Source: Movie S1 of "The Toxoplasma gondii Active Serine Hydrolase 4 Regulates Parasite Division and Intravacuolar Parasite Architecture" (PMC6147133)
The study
The authors delete the ASH4 gene in the intracellular parasite Toxoplasma gondii, grow the parasites in human foreskin fibroblasts, and test what the enzyme does in the parasite's replication cycle. Parasites multiply inside a vacuole in the host cell, each mother forming two daughters internally.

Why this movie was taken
It is the wild-type reference, to be compared with a similar movie of parasites lacking ASH4. The parasites are the RH strain (Δku80 Δhxgprt background) and express Tandem Tomato in their cytosol (shown in grey); host cells are not labelled. Live epifluorescence at 37°C and 5% CO2, begun 6 to 8 h after infection. Single panel, one image every 10 min, with a printed clock running from 0 to 800 min; playback 7 frames/s. Scale bar 5 µm. The red arrow on the first frame marks the parasites followed as stills in a figure. The genotype is not printed in the frames; it comes from the caption and file number.

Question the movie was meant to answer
How do wild-type parasites divide over time, and how are they positioned relative to one another within a vacuole?

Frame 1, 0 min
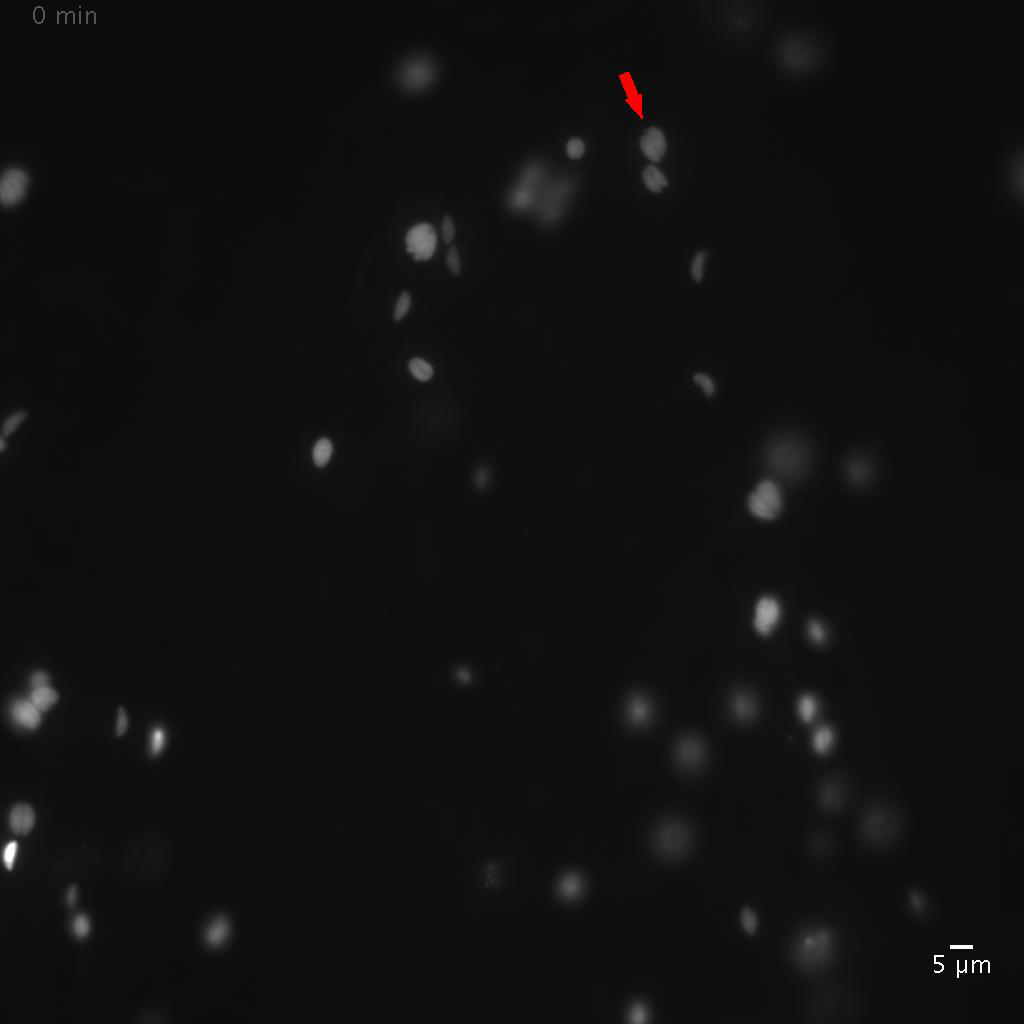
Toxoplasma tachyzoites are growing inside unlabelled fibroblasts, each lineage in a parasitophorous vacuole that the invading parasite made from host membrane and then modified. Cytosolic Tandem Tomato fills the parasites, so they stand out while the vacuole membrane and host stay dark.

In other work, tachyzoites divide by endodyogeny about every 6 to 8 h: two daughters assemble around their own cytoskeletons inside the mother, then emerge and take over her plasma membrane. Sisters usually stay joined at their basal ends through a residual body, which helps keep their cycles in step and arranges them as rosettes of 4, 8 and 16. This wild-type series sets the normal timing and geometry against which parasites lacking ASH4 can be judged.

At 6 to 8 h after infection, the population is around its first divisions and is not synchronous between vacuoles. Some vacuoles still hold one crescent-shaped parasite about 7 µm long, others hold two lying side by side with a thin dark cleft between them, and a few larger, lobed clusters probably hold four. The arrow marks two neighbouring groups, the upper one apparently a closely apposed pair. Daughters still inside a mother would not be resolved by this cytosolic marker, and the blurred vacuoles lie out of focus and cannot be counted.

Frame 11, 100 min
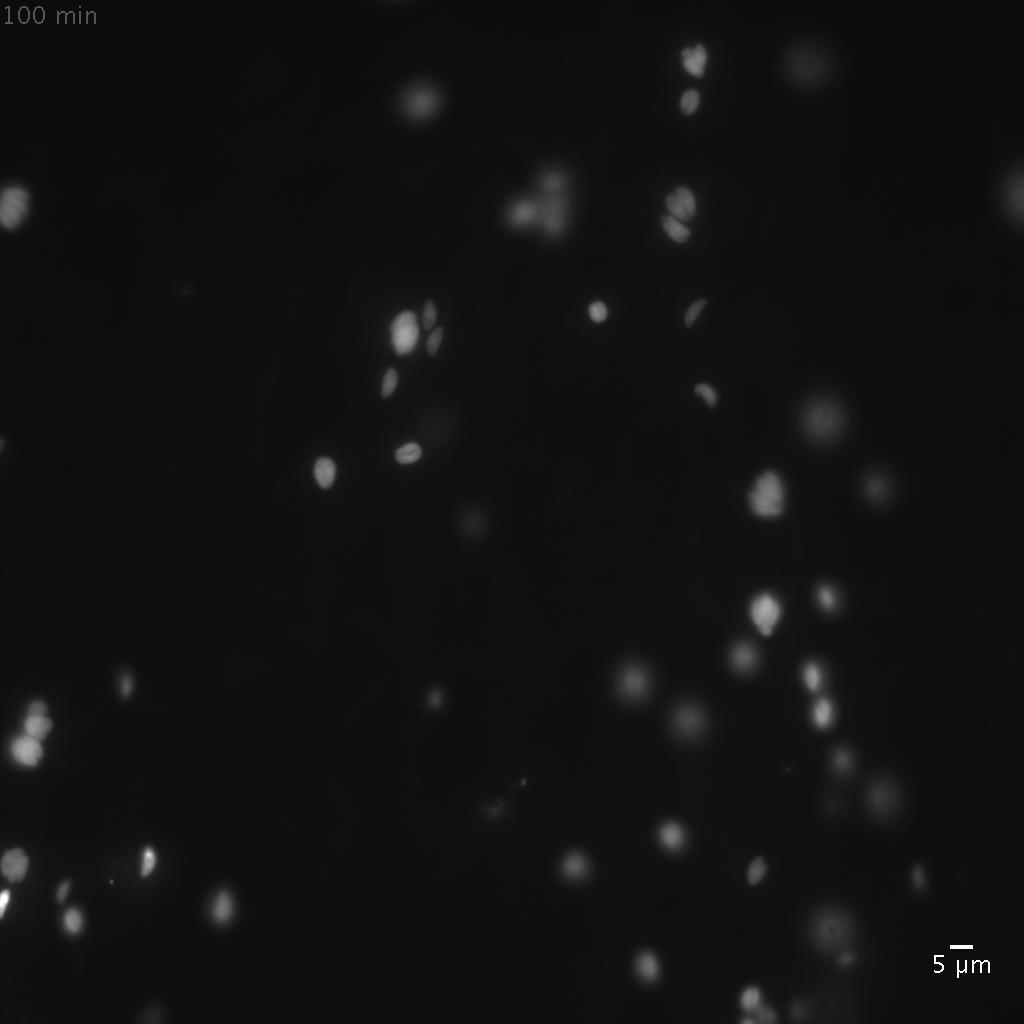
The parasites are mostly between emergence events, and the host cells are moving their vacuoles. The isolated crescents next to the larger cluster are still single, and the clearest pair still has one cleft although it has turned as a unit. That fits 100 min being only about a quarter of a typical cycle; growth and early daughter assembly may continue unseen.

One small, rounded vacuole travels roughly 35 µm, mostly in the first 70 min, while a nearby crescent barely shifts and other vacuoles move different ways, so stage drift cannot explain it all. At about 0.4 µm/min this is far slower than gliding motility, so host-cell migration or cytoplasmic movement probably carries it.

Within larger vacuoles, the parasites remain clustered while their lobes spread, re-pack or rotate. Both arrowed groups stay adjacent and now show clefts, but tilt or focus could expose these without a new division. Such cohesion is consistent with basal connections, which this marker cannot show.

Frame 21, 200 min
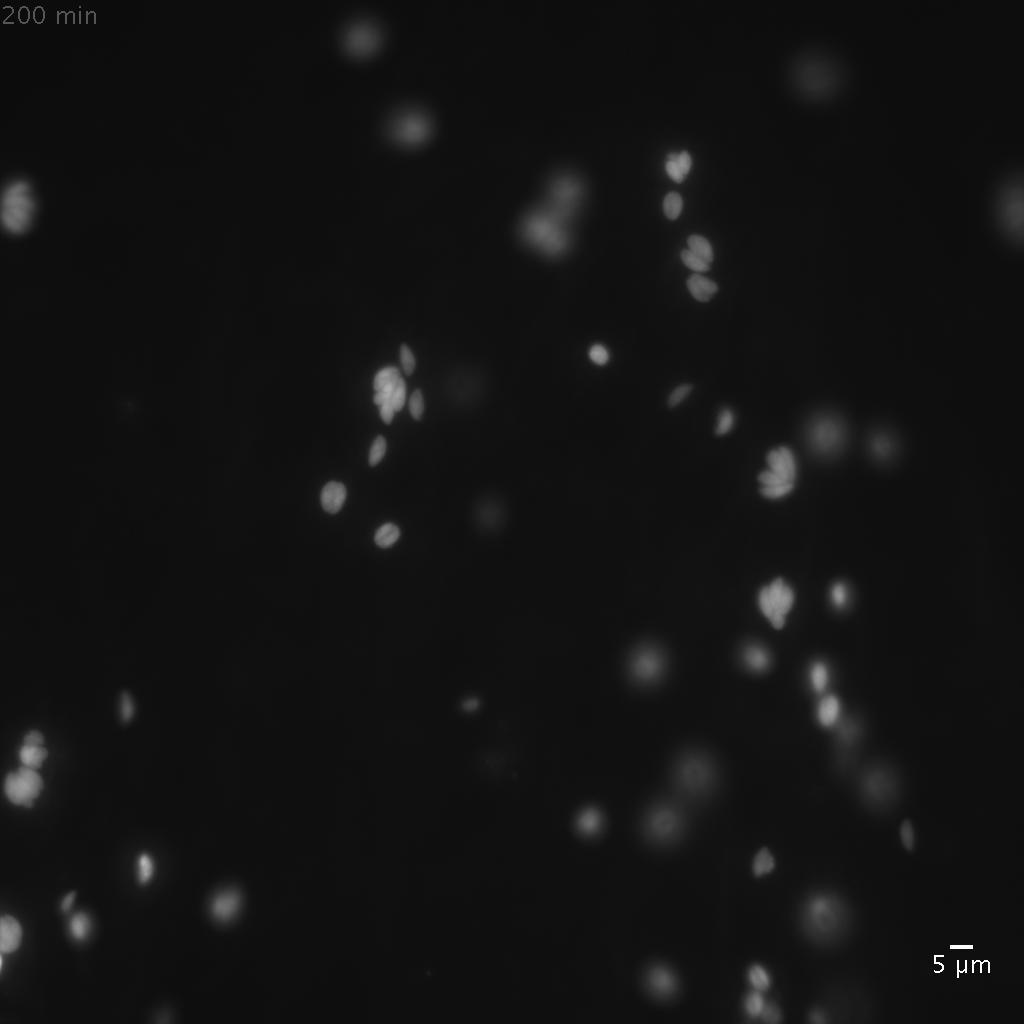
The larger vacuoles are opening into fans of separately visible parasites, while most single parasites have yet to divide. The cluster beside the isolated crescents was a smooth oval and becomes deeply lobed, mostly after about 150 min, with one tapered parasite projecting. Two other large clusters splay into fingers that still converge. Daughters emerging and finishing their separation would produce this, but so would existing sisters spreading apart or rotating into view; without a countable doubling, I can't choose. The converging ends fit basal tethering.

In the two closely apposed groups beneath the heart-shaped vacuole, the upper remains two-lobed and the lower broadens with a notch, possibly late emergence. The crescents beside the large cluster stay single and the clearest pair keeps its one cleft, so those lineages have gone at least 200 min without visible division.

The heart-shaped vacuole and its neighbour move about 24 µm toward the two groups below, probably carried by host-cell movement. Each vacuole stays intact, so this is not parasite egress.

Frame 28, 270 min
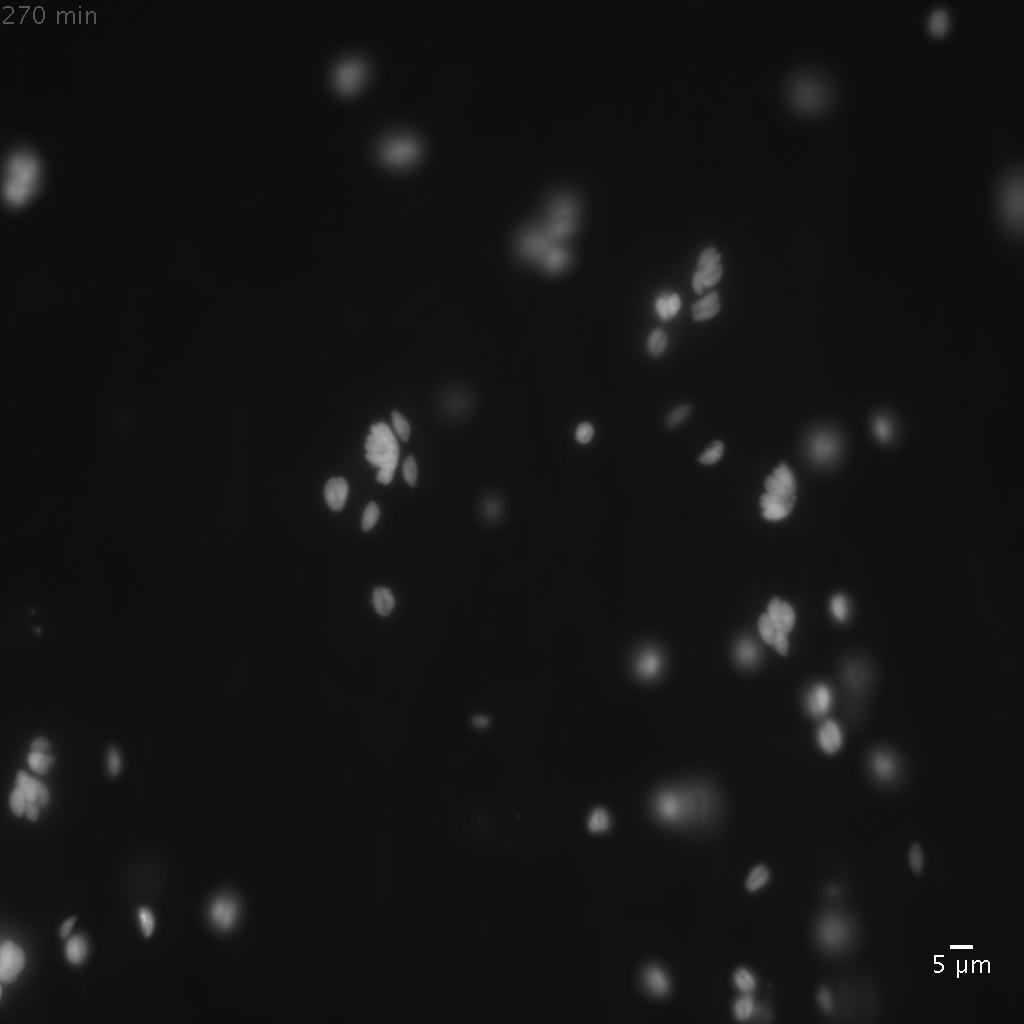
Several vacuoles go through a round of division, and within each the sisters act together. The upper of the two neighbouring groups is a clean pair of plump parasites until 220 min. By 230 min its edge carries several slimmer ends, which persist to 270 min. Two mothers releasing four daughters fits better than a turn, because both plump bodies disappear within one 10 min step and do not return.

The splayed fan shows about four thick parasites until 230 min, then roughly twice as many narrow ones in a compact stack by 250 min, another probable emergence. The large cluster beside the crescents changes from four or five thick fingers to a finely serrated body at about 260 min, which may be a third, though overlap prevents a count. The lower neighbouring group only turns, from notched to an obvious pair, so adjacent vacuoles keep separate cycles. The crescents remain single.

Host cells keep moving the vacuoles: the large cluster, its crescents and the cleft pair shift about 15 µm together, and the heart-shaped vacuole and its companion travel about 30 µm past the two groups without merging.

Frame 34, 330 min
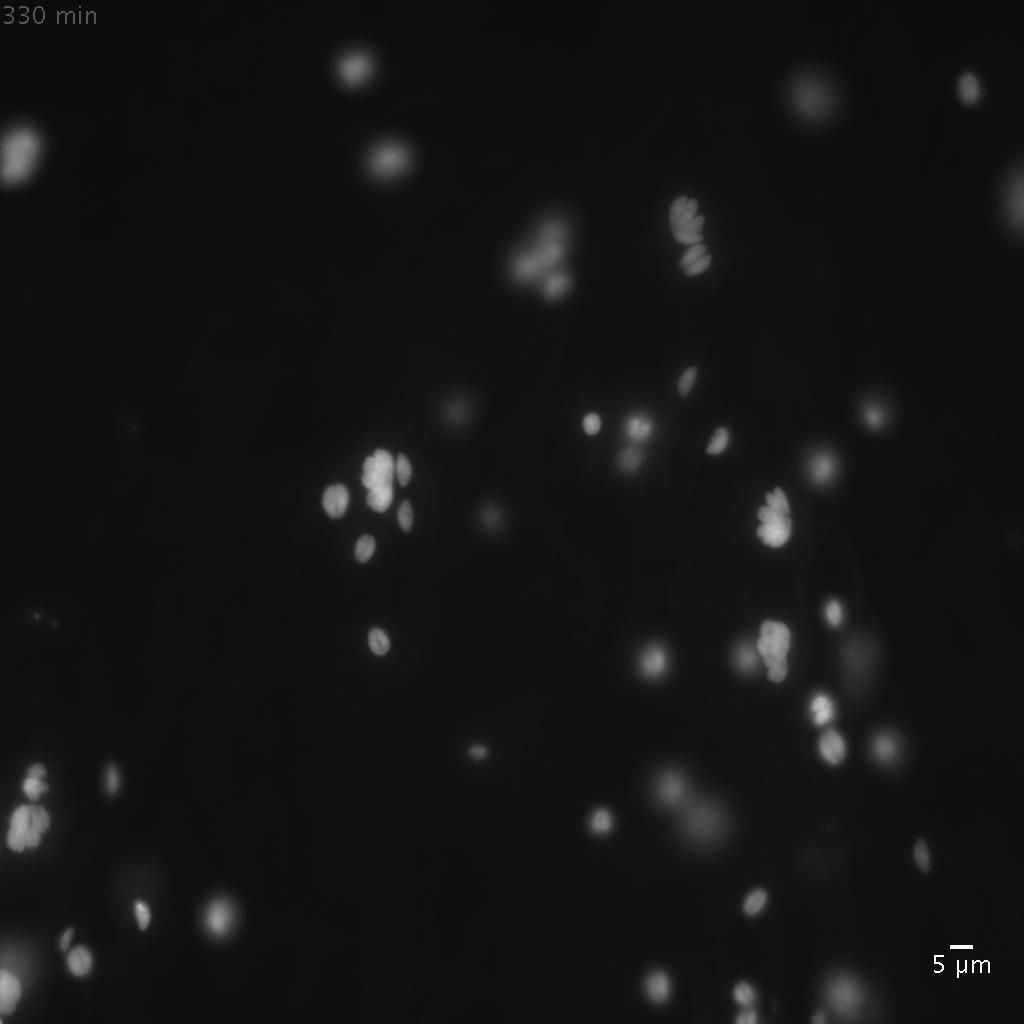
The four daughters in the upper of the two neighbouring groups now separate along their lengths. Their slim ends fan out by 290 min and stay open as four elongated parasites lying side by side, which confirms that the change near 230 min was a real doubling and not a turn. The group below it keeps one cleft, so its cycle lags.

The third crescent, below the large cluster, probably divides. At 300 min its tapered end forks, lengthwise lines appear by 310 min, and it widens from about 3.5 to 4 µm, as two daughters side by side would. The two crescents flanking the cluster are still single. In the cluster below the fan, four or five large smooth parasites give way abruptly at 320 min to a finer, pitted mass, a probable emergence that overlap keeps me from counting.

Transport continues: the heart-shaped vacuole and its companion travel about 28 µm together, while the two groups shift about 11 µm roughly the opposite way, again suggesting separate host cells or cytoplasmic streams.

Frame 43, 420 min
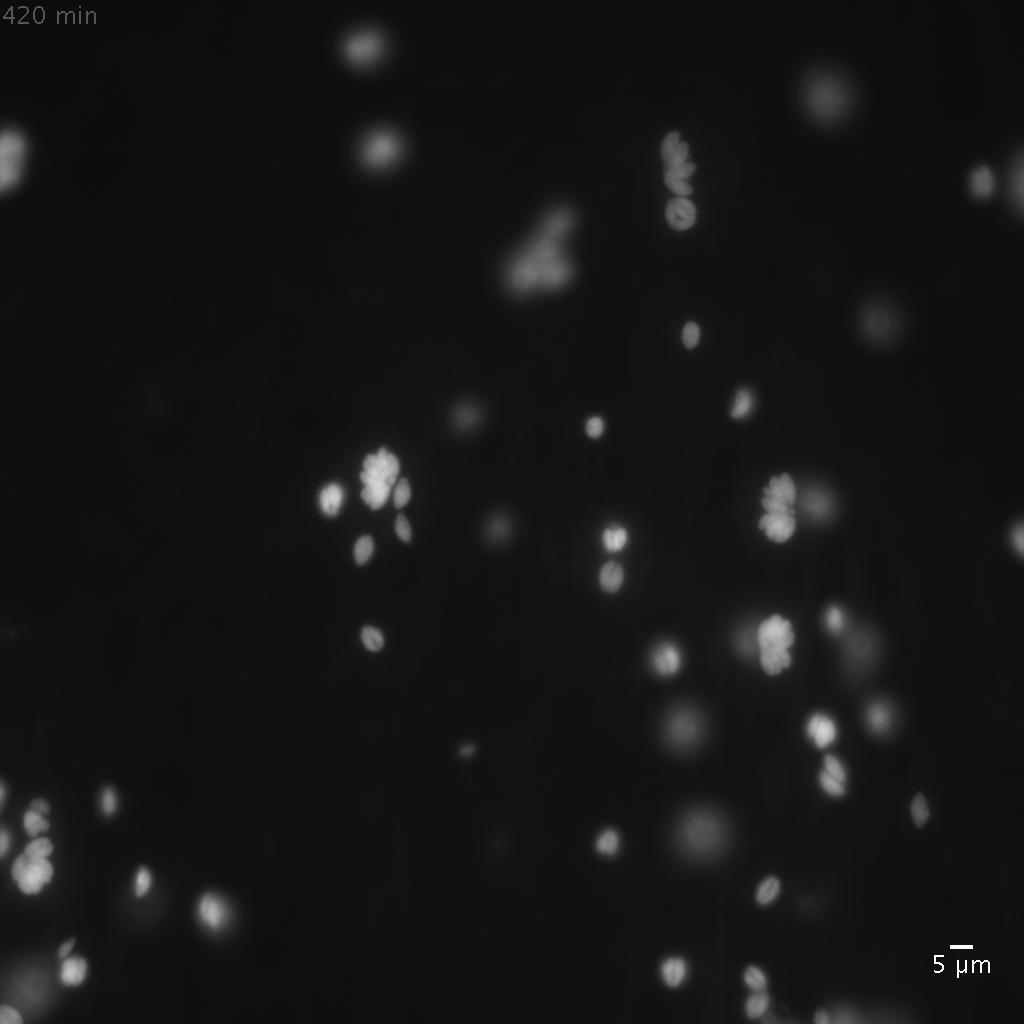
The lower of the two neighbouring groups divides, about 150 min after the group above it. It is a clean pair up to 370 min; at 380 min the two bodies become lumpy, and from 390 to 420 min they form a rounded mass of several thin lobes around small dark gaps. Two mothers releasing daughters explains this better than an end-on view, because the internal outlines change as well as the profile. The upper group keeps its four, stretched into a staggered column.

The slender crescent below these groups probably also divides: its tapered ends become blunt between 370 and 400 min, and it stays a wider oval, about 4 µm across. The two crescents flanking the large cluster are still single at 420 min, so they are slower. Further down, a tight pair gradually slides out of register yet stays in contact, as a basal link would allow, though the vacuole could also confine it.

The heart-shaped vacuole and its companion travel about 25 µm, fastest near the end, opposite to the neighbouring groups' 11 µm or so, again suggesting host-driven transport.

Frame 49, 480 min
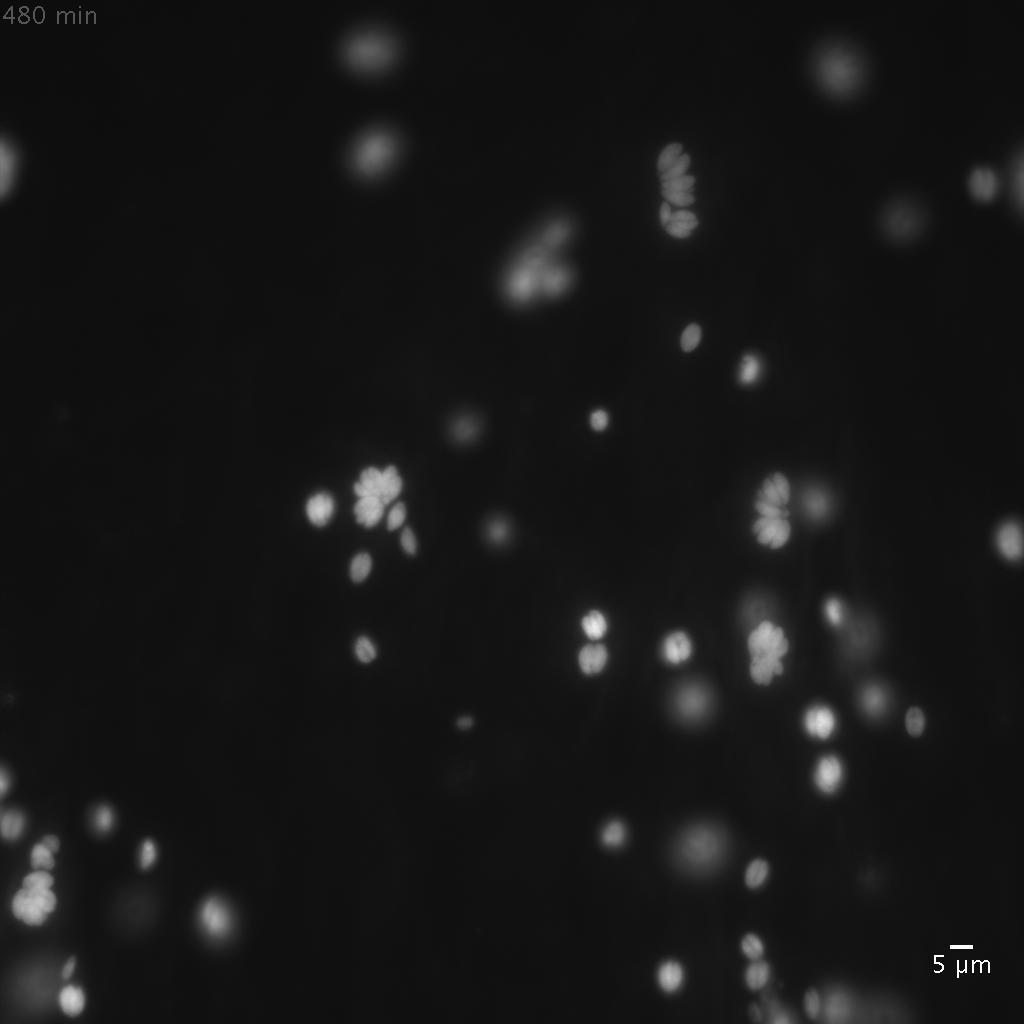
The daughters in the lower of the two neighbouring groups are separating after their emergence near 380 min. At 430 min one slender parasite swings out from the rounded mass and stays apart to 480 min, so at least three can be seen. The upper group keeps its staggered row of four.

The tight pair that had slid out of register goes through a probable division of its own. Its single oblique cleft is clear at 430 min; at 440 and 450 min the body is jagged, with at least three narrower parts, and it then compacts without regaining the cleft. Slipping of two sisters would not add parts, though overlap prevents counting four.

In the large cluster with its crescents, petals open from about 450 min into bundles that stay in contact, as a shared basal anchor would allow. The flanking crescents remain single at 480 min although slightly broader, which suggests slow growth more than arrest. The heart-shaped vacuole and its companion travel about 19 µm, and the companion shows as a clean pair with a sharp lengthwise cleft by 460 to 470 min.

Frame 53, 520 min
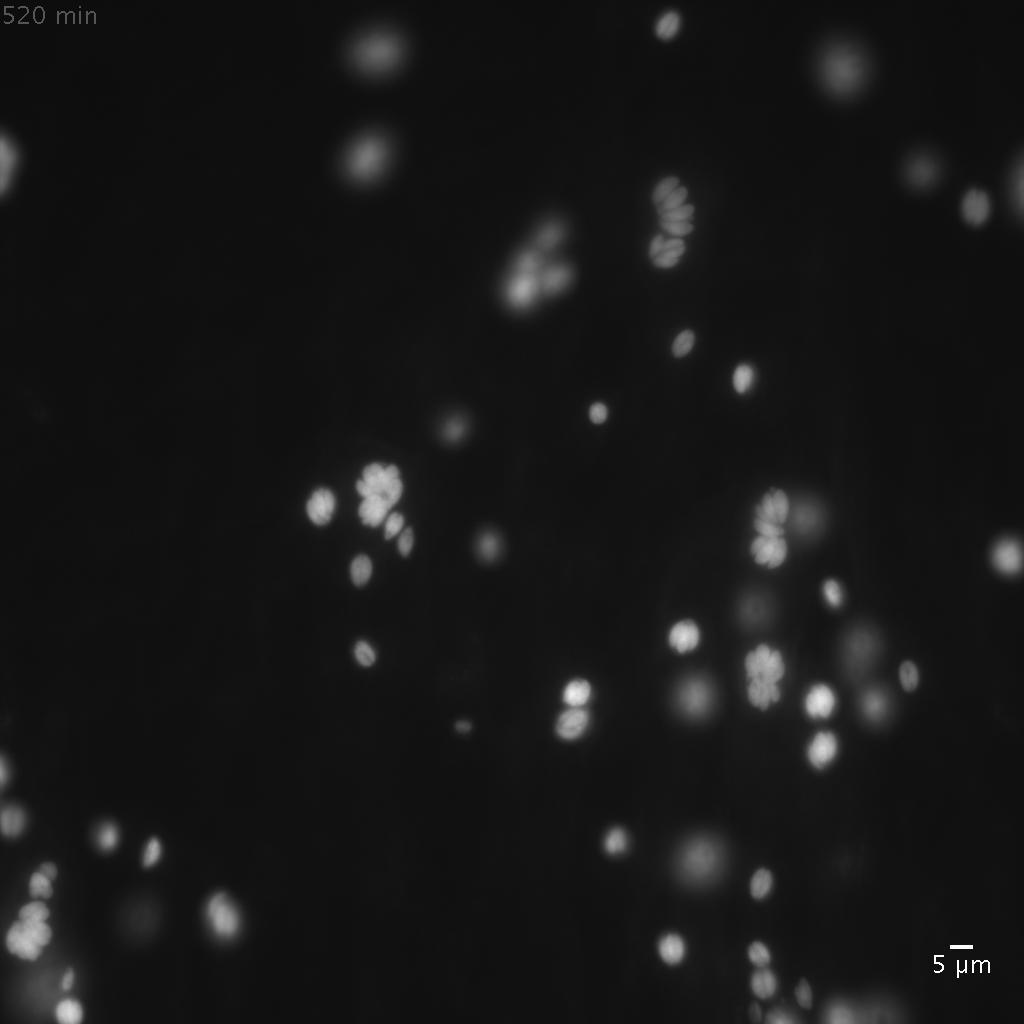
The companion of the heart-shaped vacuole probably divides. It is a clean pair at 470 min, its two halves break up at 480 to 490 min, and by 500 to 520 min it holds oblique clefts between several narrower parts. Rotation of a pair would move its one cleft, not multiply it, so two mothers releasing four daughters is likelier. The bent crescent near the two neighbouring groups also changes, from a single notched body to two side by side with a cleft at 500 to 510 min, its first visible division.

The lower of the two neighbouring groups keeps at least three visible parasites, and the slender one that stood apart now lies beside its sisters, so they can pivot within a shared vacuole. The upper group keeps four in a staggered row.

Of the two crescents flanking the large cluster, the nearer one becomes blunter after 500 min while the other stays spindle-shaped. The heart-shaped vacuole and its companion travel about 15 µm together. A cleft pair enters from outside the field, probably carried by its host cell.

